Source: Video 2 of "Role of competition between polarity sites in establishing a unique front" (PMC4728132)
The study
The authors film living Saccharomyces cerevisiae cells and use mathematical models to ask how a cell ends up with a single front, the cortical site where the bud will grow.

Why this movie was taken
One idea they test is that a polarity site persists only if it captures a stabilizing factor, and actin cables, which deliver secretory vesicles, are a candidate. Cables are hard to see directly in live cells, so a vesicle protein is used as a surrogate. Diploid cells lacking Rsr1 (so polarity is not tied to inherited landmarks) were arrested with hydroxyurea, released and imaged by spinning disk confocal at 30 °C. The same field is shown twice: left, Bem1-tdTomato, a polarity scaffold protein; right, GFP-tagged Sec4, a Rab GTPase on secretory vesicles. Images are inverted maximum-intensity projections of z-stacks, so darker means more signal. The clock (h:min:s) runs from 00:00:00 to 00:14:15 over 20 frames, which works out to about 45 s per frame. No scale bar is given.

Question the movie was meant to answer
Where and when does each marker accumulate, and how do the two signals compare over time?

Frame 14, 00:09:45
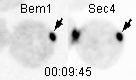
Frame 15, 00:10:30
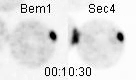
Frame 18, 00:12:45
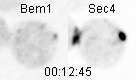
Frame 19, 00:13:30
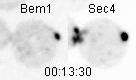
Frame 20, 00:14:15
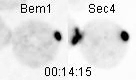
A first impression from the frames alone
Bem1 almost vanishes from an established front and rebuilds at the same spot while Sec4 stays concentrated. Seen: Bem1 is intense at 11:15, a small spot at 12:00, a faint trace at 12:45, intense at 13:30 and larger at 14:15. Sec4 stays dark and compact on the same cortex, so focus loss is unlikely, and cytoplasmic Bem1 moves the opposite way. Known: polarity clusters in this system can oscillate through negative feedback. Less expected is that the downstream vesicle marker outlasts the scaffold for at least two time points, and that the rebound is at the same place. Inference: cables, tethered vesicles, residual Cdc42 or the Bem1 trace could act as a short memory of the site. Sec4 itself is not proof of live delivery, because unfused vesicles could simply linger.

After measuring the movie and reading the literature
Vesicle cluster outlasts a brief polarity-scaffold dip
In one filmed budding yeast cell, the organizing protein Bem1 almost vanished from the chosen bud site for about a minute and a half and then returned to the same place, while most of the secretory-vesicle signal stayed there.

Budding yeast choose one cortical site for the bud. Bem1 belongs to the positive-feedback circuit that builds the site; Sec4 marks secretory vesicles delivered there. The test of cause, removing actin or secretion during a dip while imaging active Cdc42, cannot be run on these movies, so mechanism is inferred throughout.

The event is real, in one cell. Bem1 at the winning front falls from 8377 to 2133 to 391 units in successive 45 s frames and recovers to 5078 and 9741. The low point is about 5% of the start, with a visible trace remaining. Sec4 stays concentrated but is not constant: it falls about 14%, its saturated core shrinks from 32 to 20 px, and a haze appears behind the site at frame 17. Saturation could hide a larger fall. Cytoplasmic Bem1 rises during the dip and falls afterwards, which argues against focus loss, although the whole-cell sum is not fully conserved. The patch returns within about 1.6 px.

Winning sites dip and rebound in 3 of 4 non-mutant cells in the other movies. In the one cell with Cdc42 measured, Bem1 and total Cdc42 fall and recover together. In Video 3, actin patches stay gathered through one dip, but partly disperse in a second. Of six measured dips, three return within 2 px and three return displaced, two of these with a downstream marker present. That weakens the idea that such structures hold a memory of the place.

The best explanation is the known negative feedback on the Cdc42 circuit: the cluster loses most of its Bem1 and regrows from the remaining trace, while vesicles and cables turn over more slowly. Lingering vesicles remain possible; the loser in this movie loses both markers quickly, but one plotted loser keeps Sec4 slightly longer.

The source paper states that winners fluctuate, oscillate or vanish. Its Fig. 2B plots, on average for seven cells of this strain, Bem1 near a low point at 8 min and then partly recovering while Sec4 climbs, and Fig. 12 shows a similar single cell. Okada 2013 credits Howell 2012 with in-place oscillations and links poor exocytosis to relocation. What remains new is only the single-cell detail that Sec4 bridges a near-complete Bem1 dip with return at the same place. It is a clear example of largely reported behaviour.

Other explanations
1. Downstream structures are a memory that brings Bem1 back to the same place. The needed test (actin or secretion loss during a dip) cannot be run. Counts are mixed: of 6 measured dips, 3 return within 2 px (main movie; Video 1 upper, about 1 px; Video 3 first, about 1 px) and 3 return displaced (Video 3 second, about 4.6 px, frames 16-19, with Abp1 nearby; Video 4 first, about 4-6 px; Video 4 second, about 3 px, with septins present). Thus the presence of a downstream marker does not ensure return in place. The Video 4 centroid is imprecise because its mask shifts between frames 19 and 20, and these may include movement of an existing patch. For: published latrunculin data show more relocation, and impaired exocytosis gives relocation of Cdc42. About 8% as main cause.
2. Static unfused vesicles linger. About 30% as a contribution. Against: in this movie's loser both markers are faint by frame 13. For: in one of the two Fig. 2C losers Sec4 exceeds Bem1 for a point (about 10 against 4 at 3.75 min). The loser also competes for vesicles, so it is a weak control.
3. Only tagged Bem1 fluctuates while active Cdc42 is steady. About 10%: total Cdc42 co-dips in 1 of 1 Cdc42 cell measured, but activity was never imaged.
4. Focus loss, below 5%; bleaching or channel fault, below 3%.

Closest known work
Nearest: PMC4728132 (source, opened). Same strain and markers; states that winners fluctuate, and plots low Bem1 with rising Sec4. Left as new: only the single-cell description that a near-complete Bem1 dip is bridged by Sec4 with return at the same place.
PMC3730058 (Okada 2013, opened): credits Howell 2012 with "rapid in-place oscillations of the Cdc42 cluster" in rsr1 mutants; in untreated cells active Cdc42 declines before bud emergence and separately an Exo84 exocytic site grows; impaired exocytosis gives Cdc42 relocation. Differs: septin-linked, slower, no Bem1/Sec4 pairing.
PMC7328677 (review, opened): Cdc42-GTP fluctuation and negative feedback; no Sec4 persistence in the passages read.
PMC5536948 (opened): self-sustaining Cdc42/Cdc24 pool after transient recruitment; a different persistence.
PMC10569529 and PMC9027094, opened: mobile sites in mating; no match in the passages read.
Howell 2012 and Kuo 2014 did not come up in the searches and were not opened.

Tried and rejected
Focus loss, bleaching and duplicated frames rejected. A constant Sec4 signal is rejected: it dips by about 14% even under clipping. An apparent Video 4 contrast (displaced return without septins, in-place return with septins) was dropped: the second return is also displaced by about 3 px and the centroid is unreliable. Sec4 at the neck varied too (14458, 10160, 8982, 13563, 17735, 20651 in frames 15-20), with no detectable Bem1 in most frames: Sec4 can concentrate without Bem1, though during cytokinesis, and its low point overlaps the front's dip. No paper on vesicle persistence through Bem1 dips was found.

